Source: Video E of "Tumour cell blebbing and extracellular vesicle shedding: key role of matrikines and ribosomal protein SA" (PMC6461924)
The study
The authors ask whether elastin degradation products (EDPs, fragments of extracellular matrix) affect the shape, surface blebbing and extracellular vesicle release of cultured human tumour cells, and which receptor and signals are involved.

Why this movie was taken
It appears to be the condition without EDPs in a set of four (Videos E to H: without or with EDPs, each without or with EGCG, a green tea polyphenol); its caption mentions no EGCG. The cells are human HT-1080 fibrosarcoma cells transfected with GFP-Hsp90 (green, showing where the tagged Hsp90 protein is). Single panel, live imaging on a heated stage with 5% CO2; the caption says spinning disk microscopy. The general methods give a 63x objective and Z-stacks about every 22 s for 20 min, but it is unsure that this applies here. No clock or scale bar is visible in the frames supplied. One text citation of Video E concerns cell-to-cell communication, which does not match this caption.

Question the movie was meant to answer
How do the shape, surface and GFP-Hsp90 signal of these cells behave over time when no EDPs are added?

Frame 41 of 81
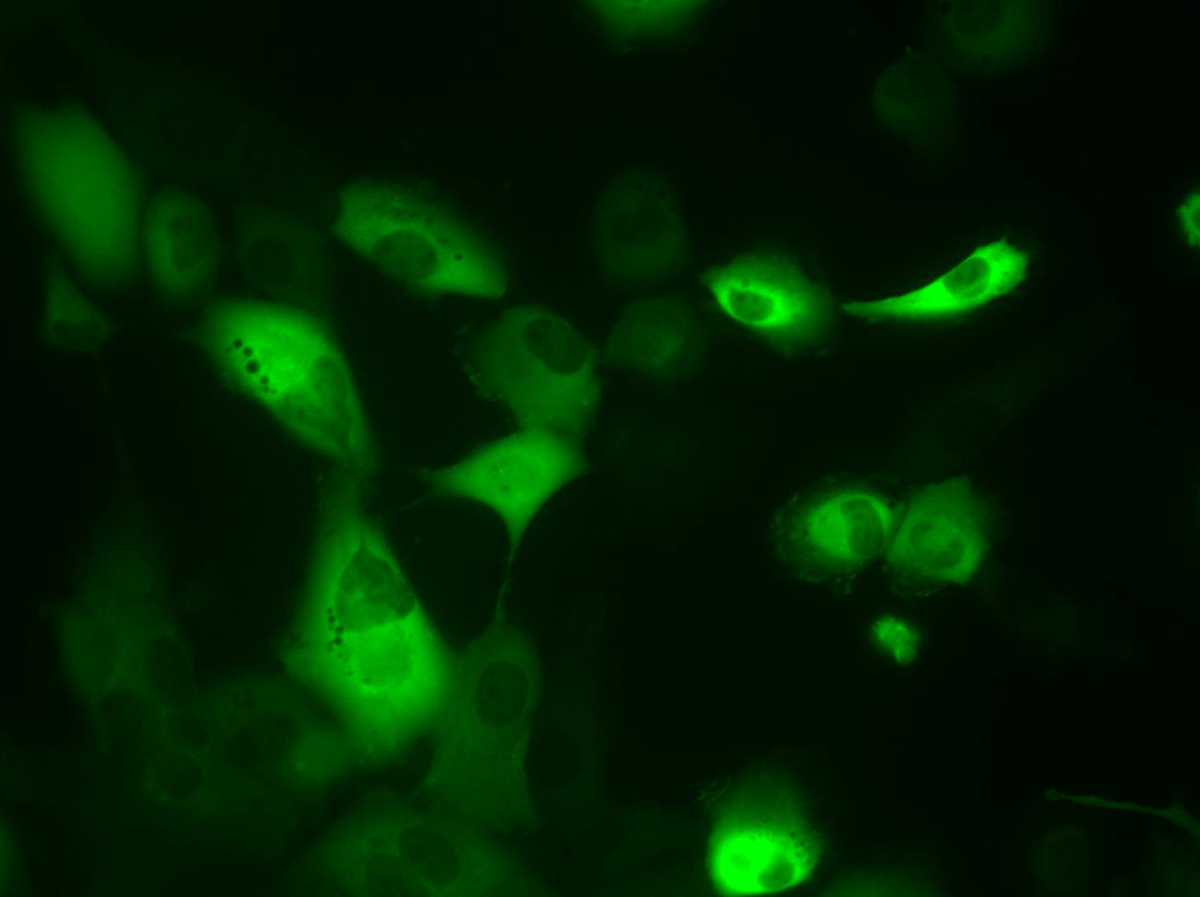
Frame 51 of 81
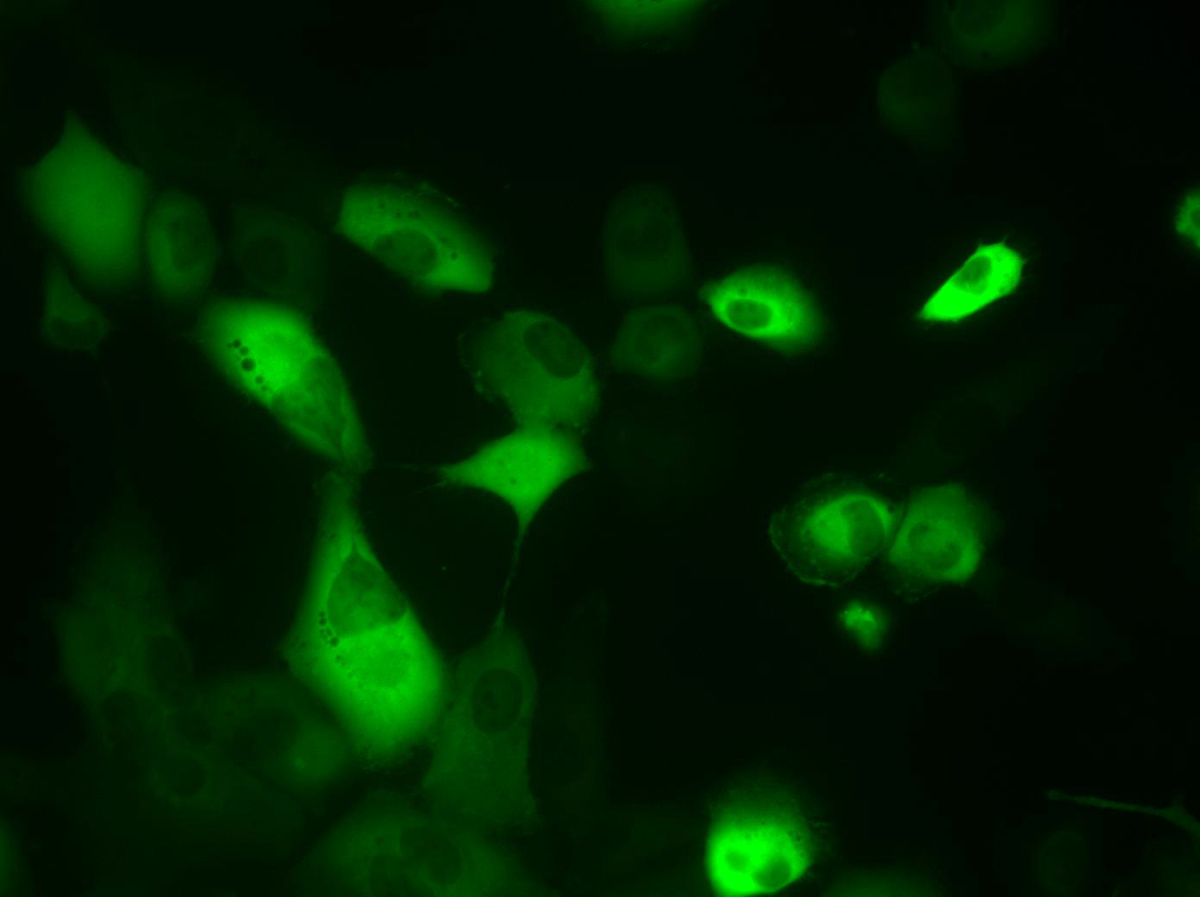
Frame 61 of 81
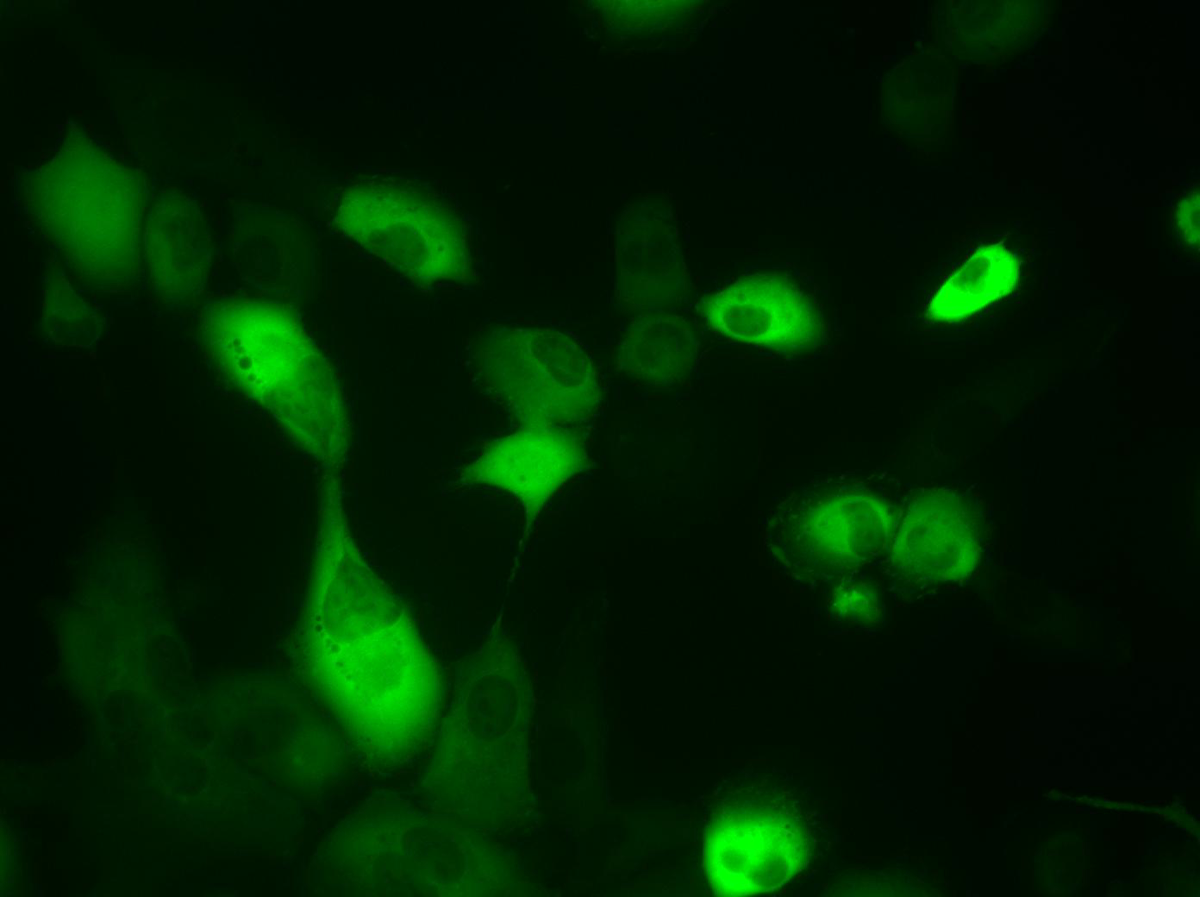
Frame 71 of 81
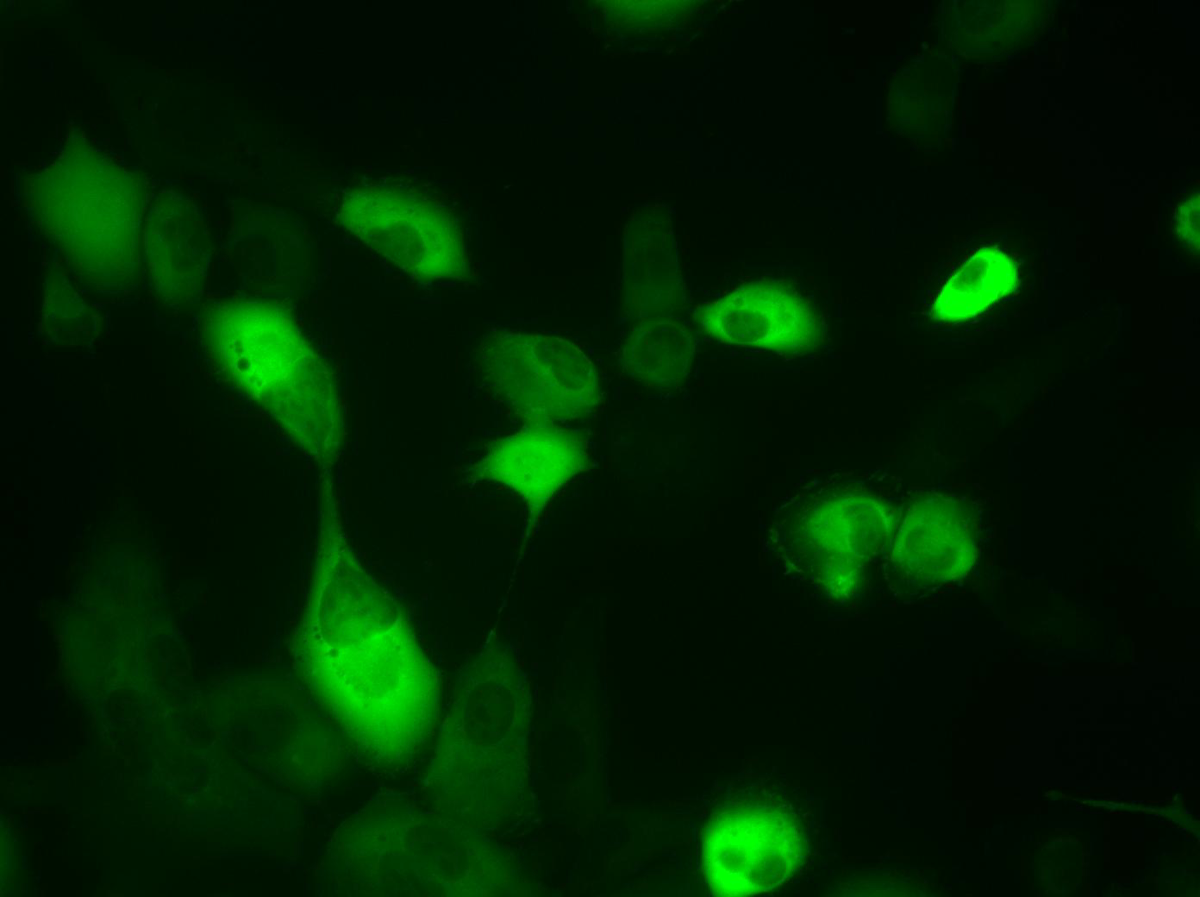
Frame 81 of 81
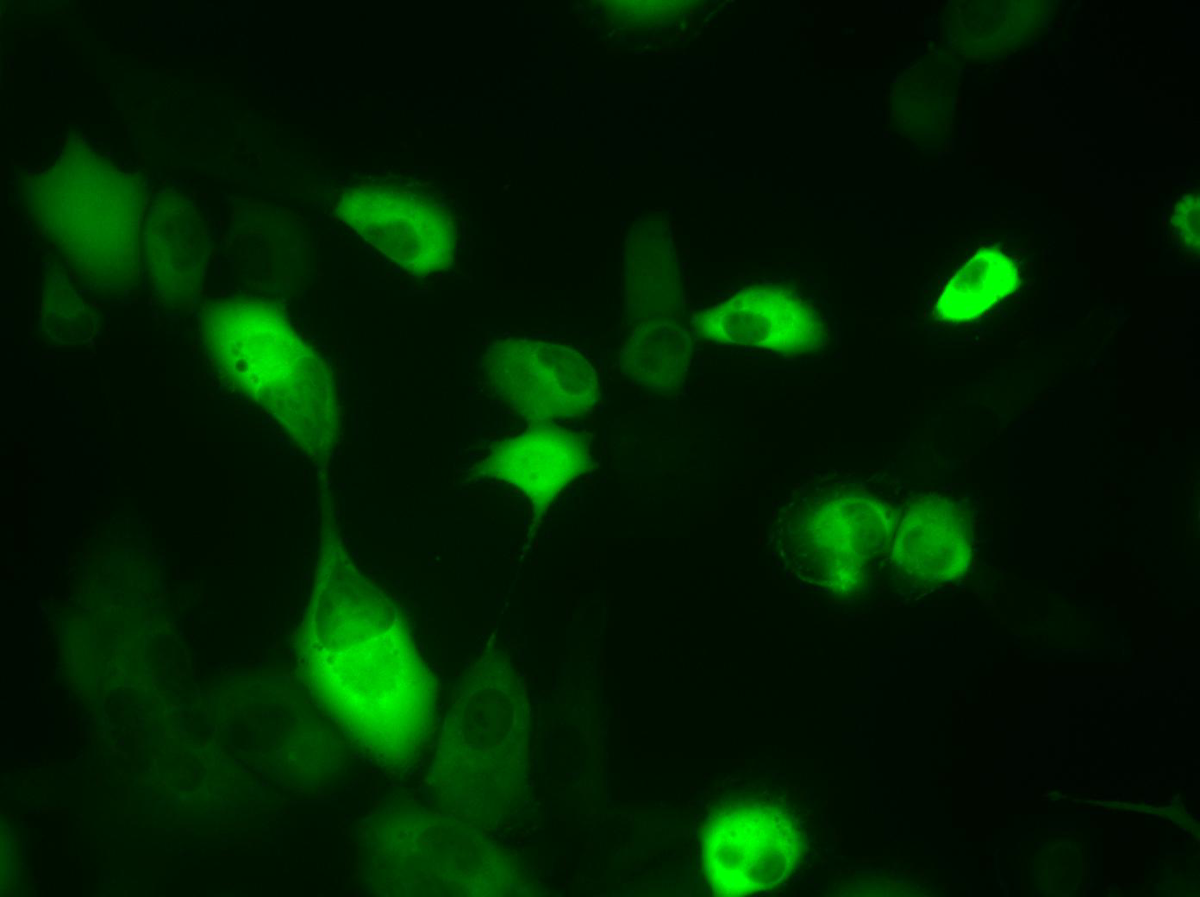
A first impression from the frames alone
A GFP-Hsp90-containing body from the medium is apparently captured and held by a tumour cell. Seen: a haze sharpens into a lobed body without a stalk to either cell, moves in small, similarly directed steps toward one cell, docks by about frame 65 and stays. Fine projections face it during the approach, and a thick GFP-Hsp90 band later joins it to the cell's centre. Established: filopodia can pull in particles, and non-professional cells can engulf dying cells or fragments. Inference: the recipient may reel in and perhaps engulf material from another transfected cell. The study focuses on vesicle release, so uptake of a large donor fragment would be the reverse route for the tagged protein. Flow toward the cell remains possible.

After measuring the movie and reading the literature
Drifting cell fragment sticks to a tumour cell
In one control culture, a single bright lump of cell material sinks out of the fluid, moves towards a tumour cell, is met by a short thread near the end and then stays attached; whether the cell pulled it or swallowed it was not tested.

The event is real but single: one body and one cell in one of the four E-H movies. The tests that would show pulling or engulfment (flow tracers, Z-position, membrane or actin labels, actin block) could not be run here.

In the culture without elastin fragments, a faint disc appears below a touching pair of cells at frames 35-36 and collapses into a sharp lobed body by frame 39 with similar summed signal, as an object sinking into focus would. It crosses about 70 px in 29 frames and docks on the left cell. The stage is steady.

What moves it is unclear. It was already drifting towards the pair while sinking, and in frames 39-50 it slid at 2.6-2.8 px per frame, heading towards the cell, with no visible link. That fits flow or sliding. A strand from the cell's edge appears at about 53-55 and is plain by 56-60. After that the path runs straight at the cell (cosine 0.95-1.00), but speed does not clearly rise (2.2-3.3), and the heading was poorest (0.47) while the strand was appearing. No free particles exist to measure flow. I put late drawing-in by the protrusion at about 50%.

Afterwards the body stays to the end. Its excess signal falls 8% from frame 60 to 81, against about 4.5% for the field, and no extra signal is detected in the cell core. It had lost about a fifth earlier, mostly at the frame-51 focus/brightness break. It remains a bright lump at the edge; the 'thick band' is probably the body moving inward over the rim. Retention is seen; engulfment is untested.

No comparable arrival was found in 3 of 3 sister movies. By eye, Videos D and 4 show small vesicles reaching a neighbour with elastin fragments present, which the authors describe as binding followed by fusion or endocytosis. So the kind of event is the paper's own; what is left is one larger body without stimulation. Tethering of apoptotic bodies by filopodia is also in print (PMC4876976).

A side result: movie frame 1 is the end state placed first. It differs from frame 81 by one ordinary step, and increasingly from earlier frames. By eye, S Fig 9b uses this image as control 't0' and a frame near 58-61 as 't20min': the body is docked at 't0' and free at 't20'. The panels thus do not show the retraction of control cells visible from frame 2 on. Settling of brightness after breaks and a snapping tail indicate that frames 2-81 run forwards.

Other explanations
1. Flow or sliding alone, then adhesion (about 30%). For: same-direction drift while out of focus, motion before any link, no gain in speed after it. Against: the direction changed from mostly leftward to straight up once the strand was clear. Flow could not be measured; puncta stuck to the dish are no test.
2. Filopodia too thin or dim to see, pulling from landing onwards (about 12%). For: early heading towards the cell, projections facing it. Against: no link seen in frames 39-50.
3. The body is a live cytoplast that crawls (about 5%). For: irregular, shape-changing. Against: it came from suspension only some frames before.
4. Movie reversed, so the body is being shed (under 3%). For: frame 1 is the end state and S Fig 9 labels it t0. Against: brightness settles gradually after the breaks at 2 and 13, and a cell tail snaps back within 1-2 frames at 44-46. Total signal falls from frame 21 to 81 overall, but with dips at 32-33 and a small rise at 52-58, so fading alone is weak evidence.
5. Full engulfment as a later fate (about 10-12%, not exclusive of the above): not excluded, no direct evidence.

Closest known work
Nearest, opened: PMC6461924 (the source). Same: HT-1080 cells, GFP-Hsp90, shed material bound by a neighbour and said to be fused or endocytosed. Differs: with EDPs, vesicles of 0.3-3.3 um. Left as new: one case of a much larger lobed body, without EDPs.
PMC4876976 (passages opened): filopodia over 5 um long tether apoptotic bodies together; bodies of a dying cell regrouping, not capture by another cell.
PMC4484459 (opened by word search, no uptake or Hsp90 passage matched; abstract opening read): large oncosomes of 1-10 um; similar size class.
Not opened, abstract openings only: PMC6695441 (non-professional phagocytosis, described for decades in cancer cells), PMC8325834 (cancer lines engulf leukocytes), PMC11257967 (review of protrusions and EV transfer).

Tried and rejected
Flow tracers: only dish-bound spots, cell edges and compression noise, so no test of flow. Search for newly arriving bright bodies: found this body (positive control), none in G or H; hits in F are by eye a rounding cell and a growing protrusion. Reversed playback rejected. Ring test for a tether against body glow: near-side maximum 33 (frame 44) to 64 (58), but it fell to 44 and 33 at 59-60 and the far side was also bright (about 50), so not decisive. Speed test for pulling: no clear gain after contact. Heading test: already towards the cell before the strand, so not decisive. Centroids after frame 64 in a check merged with the cell and were replaced by the a check track. Frame 1 against frame 2 (13.0) is not by itself proof of a splice, since F and G also have first-step jumps of 10-12 with cells looking unchanged; the match of frame 1 to frame 81 and the cell shapes are.

